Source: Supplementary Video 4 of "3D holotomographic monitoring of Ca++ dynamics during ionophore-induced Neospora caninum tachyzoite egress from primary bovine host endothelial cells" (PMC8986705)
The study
The authors infect primary bovine umbilical vein endothelial cells with tachyzoites of the parasite Neospora caninum (strain NC-1), add the calcium ionophore A23187 (15 µM), which lets calcium cross membranes, and film live cells by 3D holotomography, in other experiments together with the calcium dye fluo-4.

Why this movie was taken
It shows infected cells treated with A23187, most likely at 42 h after infection (the file has no caption of its own; a 24 h time point was also studied). The image is a 3D view built from refractive index, with digital staining: colours are assigned by software according to refractive index. They are not fluorescent markers and do not report calcium. The paper does not say what red and green each stand for. It calls the groups of tachyzoites inside host cells meronts or rosettes. Single panel, 60× magnification. Images were acquired every 6 s; no clock or scale bar is visible in the frames seen, and the moment of ionophore addition is not marked.

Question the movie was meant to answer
How do the parasites and their groups behave over time after the ionophore treatment?

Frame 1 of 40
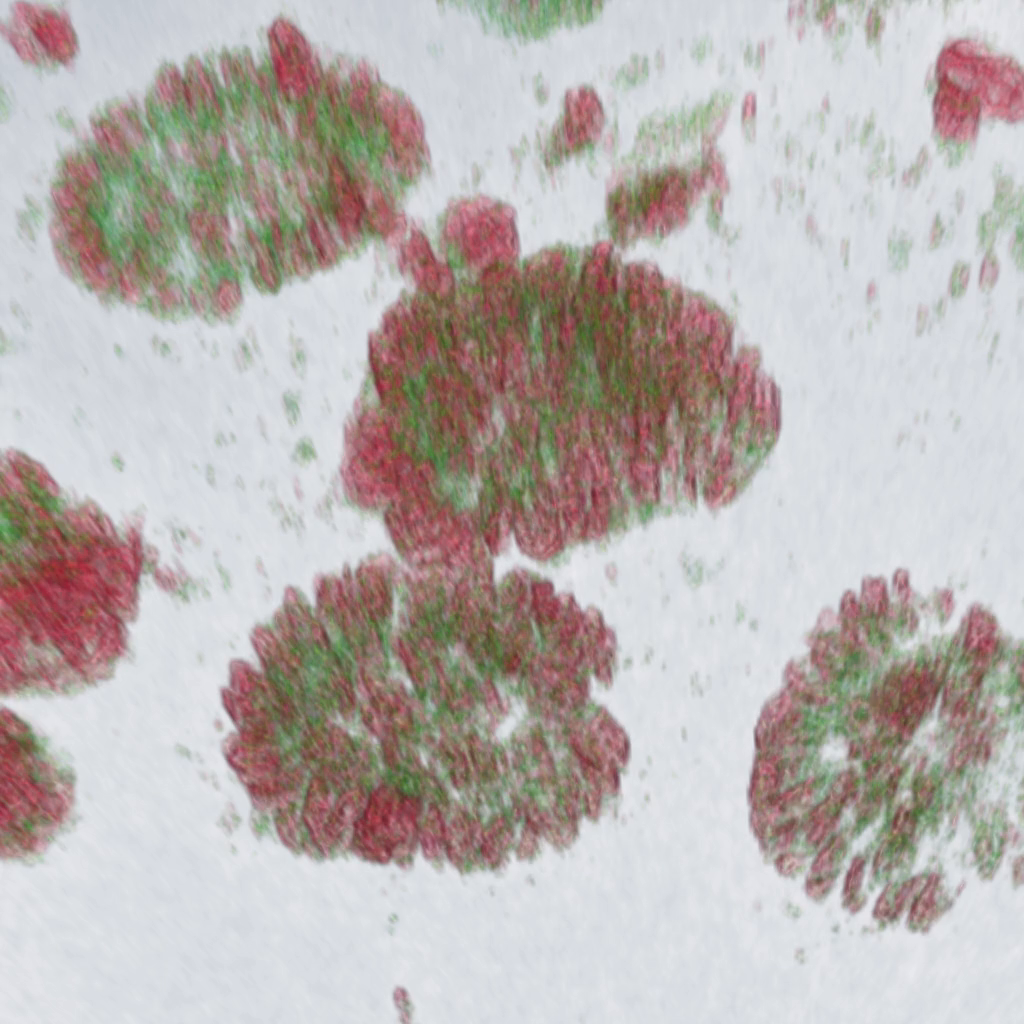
Neospora caninum tachyzoites have multiplied inside endothelial cells and now fill several large meronts. Each parasite actively invades a host cell, lodges in a parasitophorous vacuole and divides by endodyogeny, two daughters forming within each mother. Repeated rounds pack the vacuole, often as a rosette. Contrast here comes from refractive index, so the dense parasites stand out while the thin host cytoplasm and the membranes around the vacuole are barely rendered. Some clusters of small specks between the meronts lie where a companion flat view of the same field (ESM 4) shows nucleoli, so they mark host nuclei that are otherwise invisible here; finer specks are probably cytoplasmic granules.

The experiment probes the exit signal. In the related Toxoplasma, a rise in parasite cytosolic calcium triggers microneme secretion, which helps break the surrounding membranes, and switches on actin-myosin gliding. A23187 should impose that rise without the natural cues, although it also loads the host cell with calcium.

At this moment most meronts are still cohesive, with elongated tachyzoites side by side, their ends giving the borders a scalloped outline. One rosette, beside the lower central meront, looks looser, with gaps between its outward-pointing tachyzoites. The flat view shows it packed and regularly radial, so the gaps probably reflect weaker index contrast rather than early loosening. Smaller dense bodies lie between the meronts: the one abutting the upper central meront is a small vacuole holding a few parasites in the flat view, while others could be free tachyzoites or debris.

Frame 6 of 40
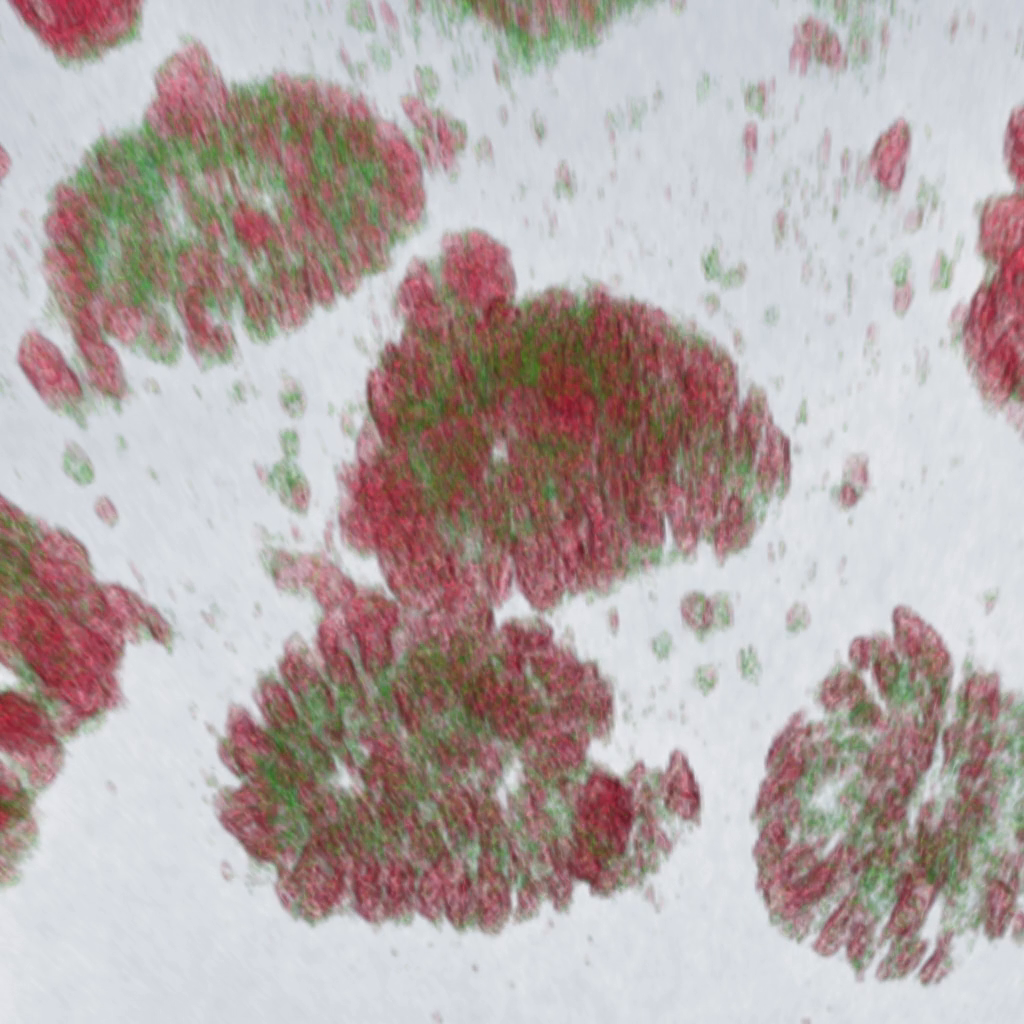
Egress seems already under way in the group at the left edge, while the other large meronts stay cohesive across these five frames, about 30 s if each frame is one acquisition. Coarse, separate tachyzoites show along that group's border and a tapered one projects from its flank by the last frame. The companion flat view, which takes in the whole group, shows more: one meront there, already disordered at the start, loses its outline and falls into separate parasites around the fourth frame, while a second meront, apparently in the same host cell, is still mostly packed. Vacuoles sharing one cytoplasm therefore need not open together.

Other movement comes from bodies outside the meronts. One clump, first seen beyond the upper central meront, passes across it and reaches the edge of the lower one, where it now looks like an outgrowth. Others travel in roughly the same direction, and the parasite borders beneath reappear unchanged. These bodies are probably floating above the cell layer, carried by medium flow, rather than gliding or emerging; they may be detached cells, debris or parasite clumps. The whole field also steps once after the third frame, as if the dish was touched; whether that marks ionophore addition is unknown.

The rosette beside the lower central meront changes slightly, with a tachyzoite at its rim turning outward. That fits early activation of motility inside the vacuole, but swelling or a softening host cell could also do it.

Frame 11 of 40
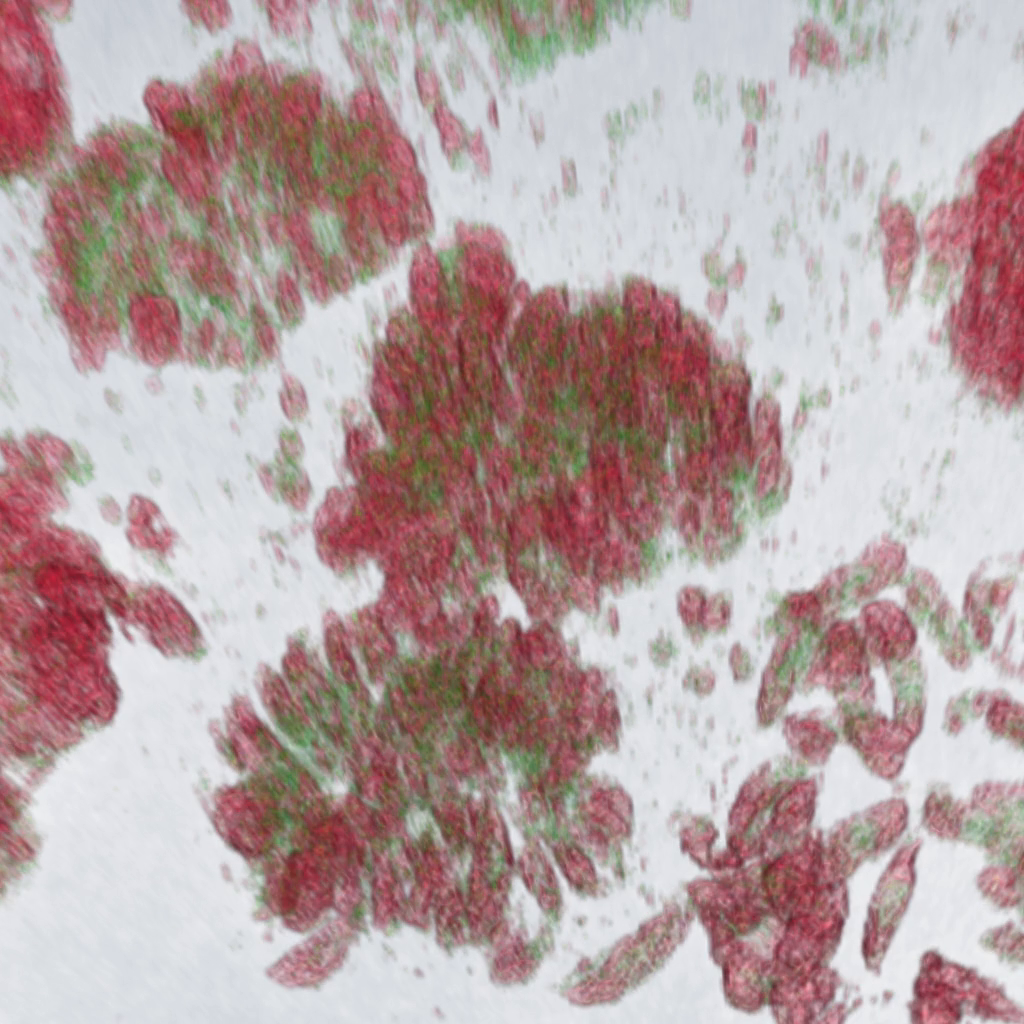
The rosette beside the lower central meront has now broken up, the first egress the movie shows from start to finish; the left-edge group began earlier and here pushes a plump tachyzoite out from its flank. The rosette's tachyzoites separate within two or three frames, roughly 12 to 18 s, then spread past the old border as single, often curved parasites and small clusters. They turn and move in different directions, unlike the shared drift of the floating clumps, so active gliding is more likely than flow or passive bursting alone.

The host cell changes too. In the companion flat view, the nucleus beside this rosette shrinks and gains a sharp outline within about two frames, as the parasites begin to part. The host membrane may have become leaky, or ionophore calcium may act on the host directly. In Toxoplasma, the secreted pore-former PLP1 is proposed to permeabilise the vacuole and host membranes ahead of rupture (PMC9113570), while the actin-myosin motor drives the parasites out; neither rupture nor calcium is visible here.

The lower central meront begins to follow at its border: gaps open between its tachyzoites, and elongated parasites appear along its lower edge by the last frame, though the one between the two groups could come from either. The upper meronts stay largely packed, so vacuoles in the same ionophore respond at different times, perhaps through differing calcium load or parasite maturity.

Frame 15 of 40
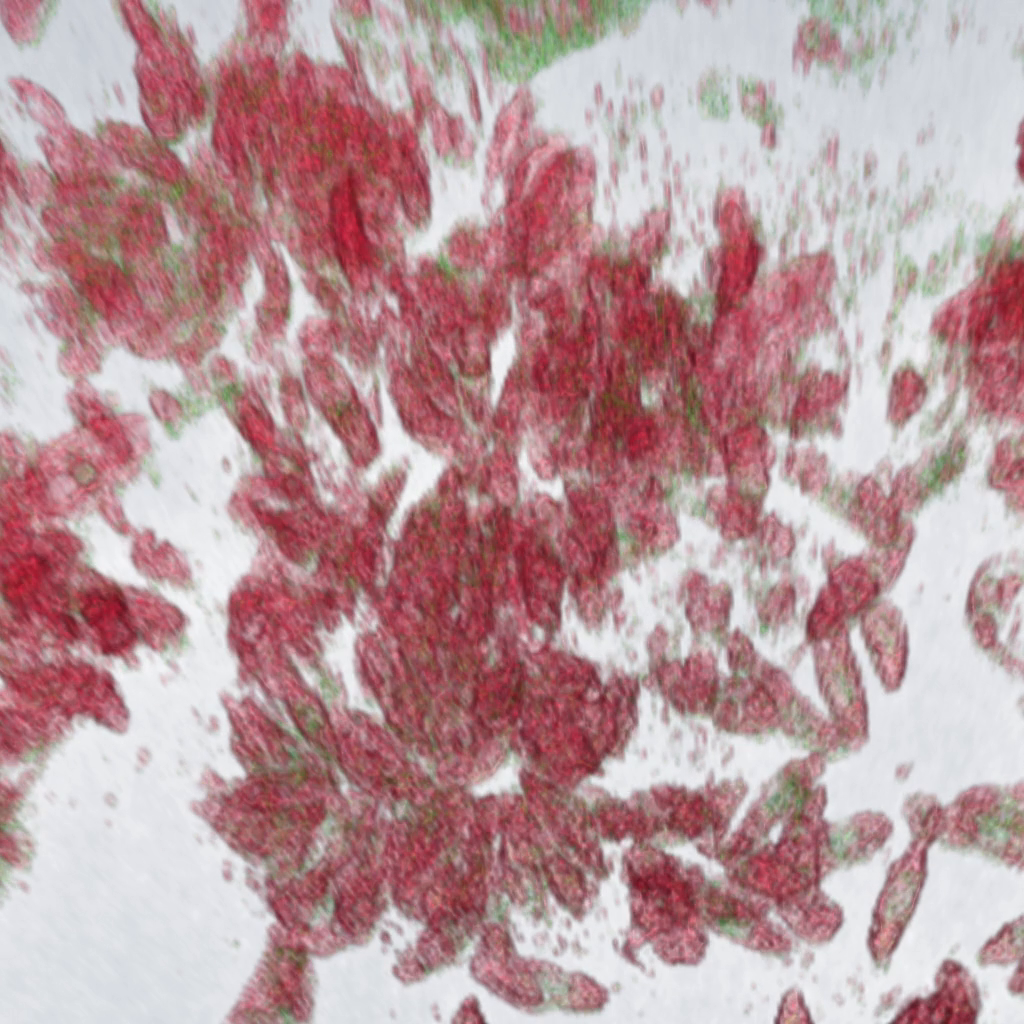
Egress now spreads to all three remaining large meronts, which open within a few frames of one another. In the upper central meront, tachyzoites first part along the flank where a small neighbouring vacuole also releases its few parasites; a cleft then divides the packed mass into bundles, and elongated parasites extend past its former outline. The upper-left meront loosens over the same frames, sending parasites beyond its rim though part of it remains compact. The core of the lower central meront, until now loosened mainly at its border, separates into bundles last. The packing I noted earlier was therefore a delay rather than resistance. The near-coincidence could reflect the time the ionophore needs to act, similar parasite maturity or signals from neighbouring lysed cells; so few meronts cannot separate these.

The parasites fan out in different directions while the nucleolar specks of the nearby host nucleus stay put, which argues against sample drift and fits motor-driven movement, perhaps helped by release of packing pressure. Yet one spindle-shaped tachyzoite from the first rosette hardly moves, so freed parasites do not all glide continuously. In the companion flat view, host nuclei beside these meronts also become sharply outlined as the parasites spread, so the host cells are altered as well. The unseen membranes still leave open whether each parasite has escaped its host cell or only its vacuole.

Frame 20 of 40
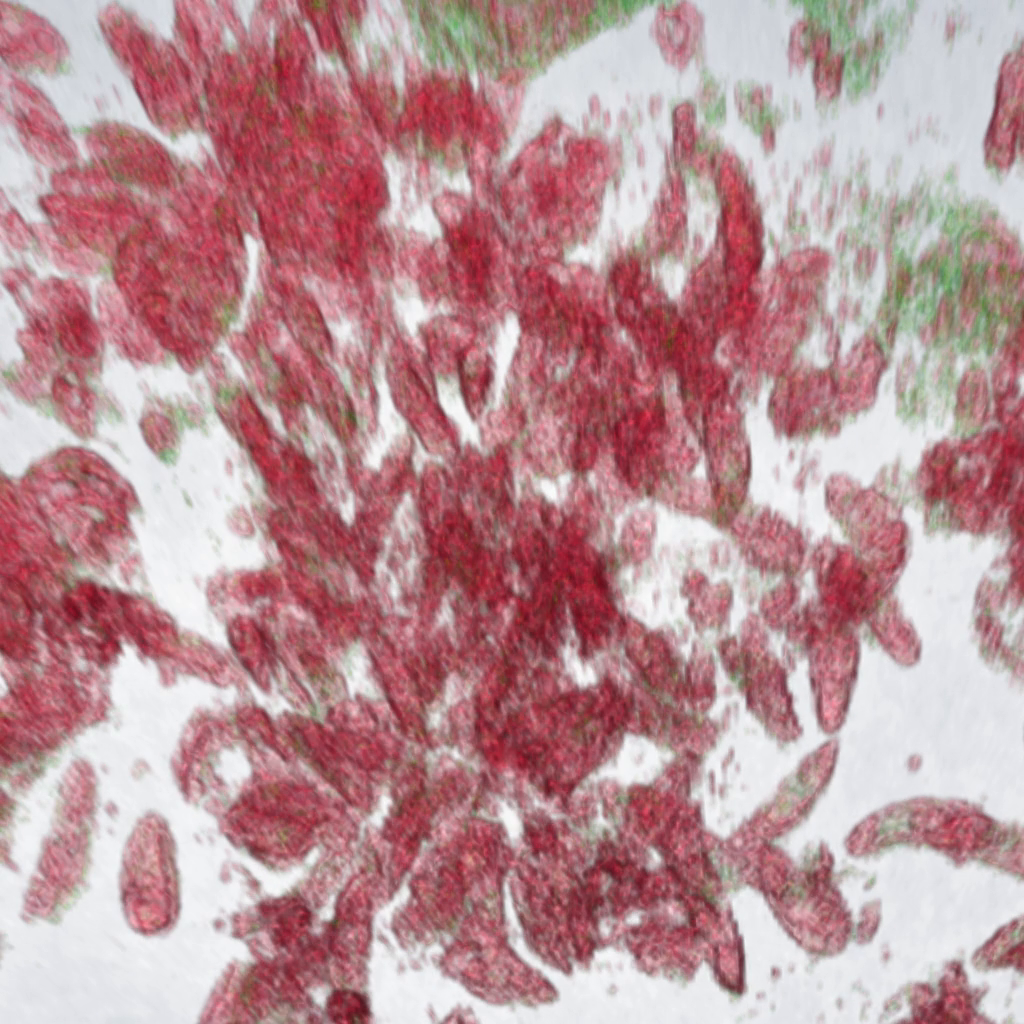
Dispersal now dominates, as parasites scatter from nearly every meront in view. The upper-left meront, still partly compact before, separates into distinct elongated tachyzoites, and the central masses break into strands. A parasite from the group at the left edge reaches toward the centre, while two isolated tachyzoites appear in formerly empty space between these groups, then stay almost still. Their distance from any meront suggests they have left their vacuoles, though their origin was not caught and they could have settled from the medium.

A host cell responds as well. Beyond the upper central meront, a region that was almost unrendered fills in as a rounded dome within about 24 s. In the companion flat view this is a neighbouring endothelial cell with its own nucleus and no visible meront, growing optically denser. It is probably contracting and thickening, as calcium loading by the ionophore could cause directly, without parasites leaving it.

Motility looks intermittent and individual. The spindle-shaped tachyzoite I called nearly immobile disappears within one frame step, so it was paused or attached rather than inert, although passive detachment is possible. Neighbouring tapered parasites barely move, while others bend into arcs or hooks. In Toxoplasma, curved bodies accompany circular gliding driven by actin-myosin; here no parasite is seen completing a circle. Sustained calcium may keep the motor active, with movement probably limited by adhesion to host surfaces and crowding.

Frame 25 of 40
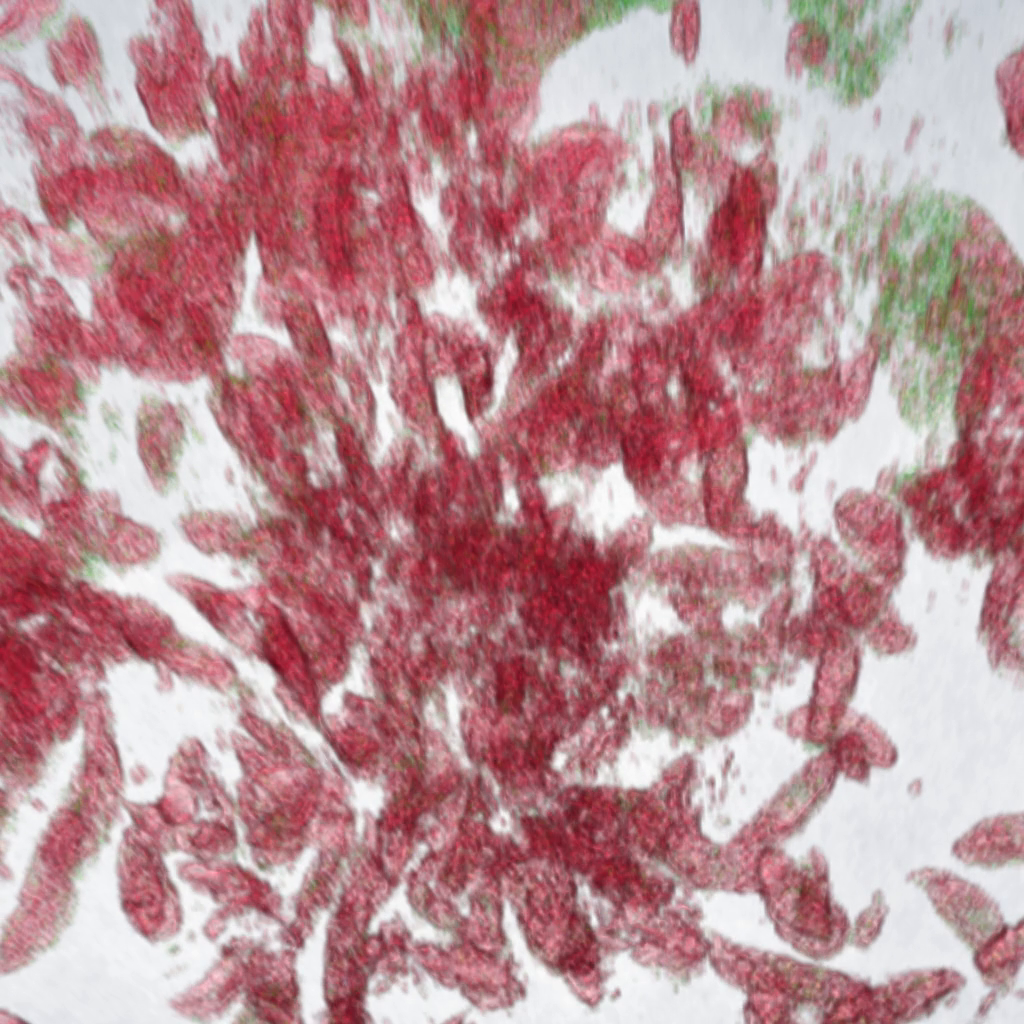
Egress is giving way to local spreading: tachyzoites move into the gaps between meronts while the central mass stays crowded. Beside that mass, a tapered parasite emerges and slides under the tip of a neighbour that stays in place, covering roughly one body length in about 18 s. Its independent path fits actin-myosin gliding, although at this frame rate a short burst would look like slow travel.

Curvature proves changeable. Below the left group, a coiled arrangement that briefly encloses a clear centre breaks into separate parasites, and an arched tachyzoite in the upper right of the core is replaced by a shorter, straighter profile, perhaps by unbending or tilting. Of the two isolated tachyzoites I called almost still, one now shifts outward while the other stays, supporting intermittent activity.

The domed host cell holds its place and becomes still denser in the companion flat view, so the host response outlasts the burst of egress, and the parasites do not visibly sweep it or the nearby host nucleus away. Membrane integrity is still unresolved, and no entry into a new host cell is seen.

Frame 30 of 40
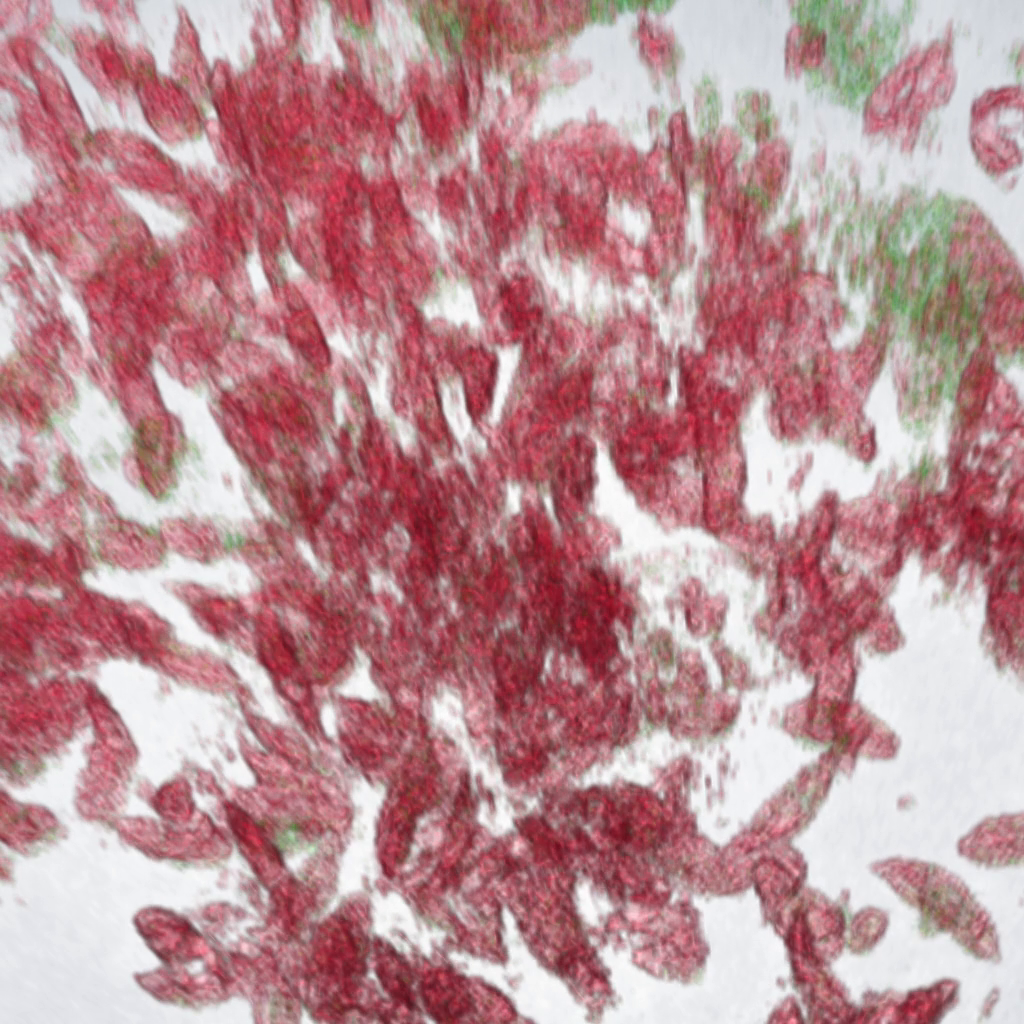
Freed tachyzoites keep redistributing, and the core now loses parasites along its right flank. There an elongated tachyzoite lying across the margin disappears and the space thins within about 18 s, leaving small rounded bodies and granular material. The companion flat view places these bodies inside a host nucleus, so they are its nucleoli, exposed as parasites that lay across the nucleus move off. The nucleus has thus stayed in place while the parasites around it dispersed.

Motility remains patchy. Below the left group, an oval tachyzoite holds its place and then shifts away from the group within two frame steps, and the long parasite beside it leaves in a single step. Curled bodies then appear among the lower cluster, but crowding hides which parasite became which. At the upper right edge, one tachyzoite bends from an elongated shape into a C within roughly 12 s, while a broad neighbour, newly arrived, barely moves. Bending without travel suggests an active motor with poor adhesion, probably under sustained calcium, although rotation in the projected volume could contribute. The spindle-shaped parasites at lower right shift only slightly, and the domed host cell persists.

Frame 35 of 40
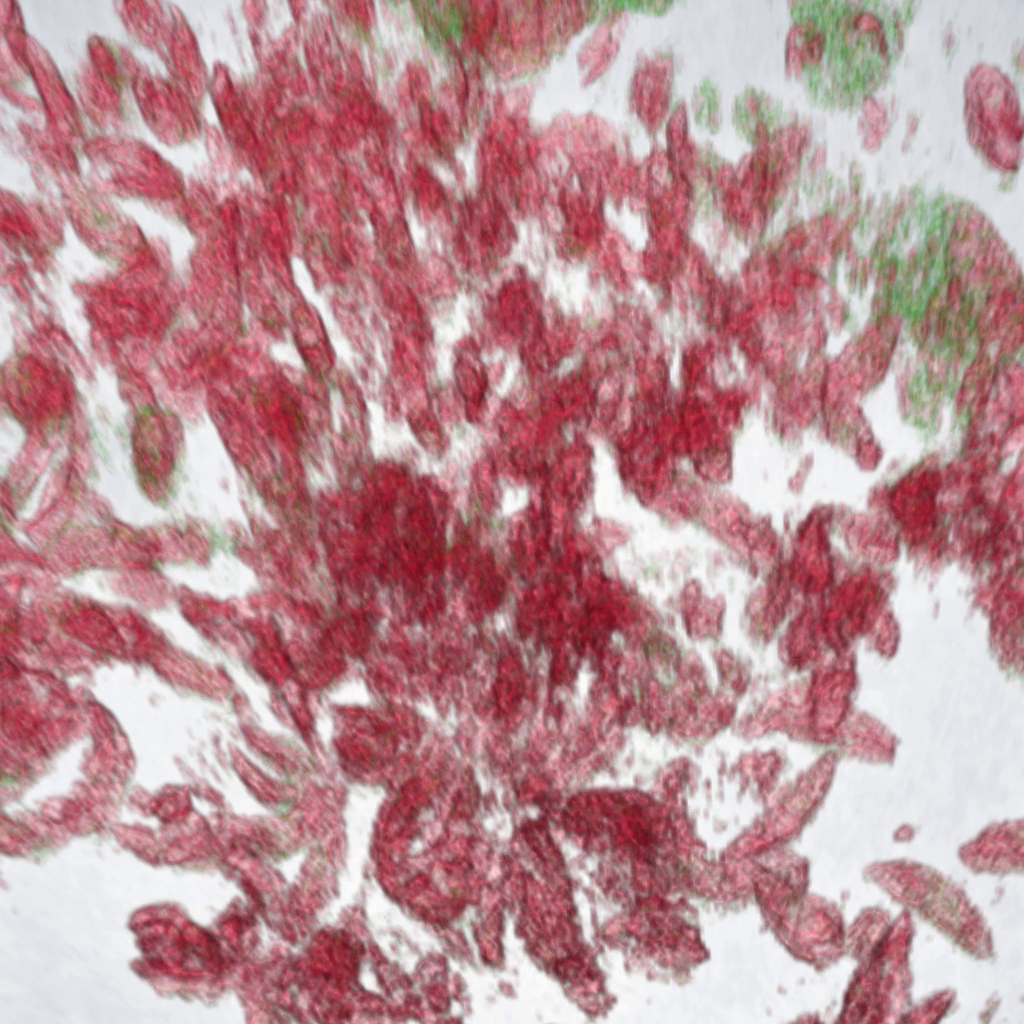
Egress has left a crowded, still active population: tachyzoites keep trading places within and around the core, with little net outward spread. The right flank, which I described as thinning, is not simply emptying. A tapered tachyzoite extends across the exposed host nucleus, tip pointing away from the core, and is gone one frame later, whereas the nucleoli beneath keep their arrangement. The parasites therefore pass over or under a host nucleus that stays fixed.

Activity is still stop-and-go. Beside the host region at the upper right edge, the broad tachyzoite that barely moved stays for two frames, then leaves in one step. The C-shaped parasite gives way to a straighter one, perhaps by unbending, although it lies at the field edge and could have been replaced. A spindle-shaped parasite at lower right and an arched one below the core hold their places. Sustained calcium probably keeps motors primed while adhesion and crowding limit travel. A denser patch in the core is more likely overlapping parasites than a re-formed meront.

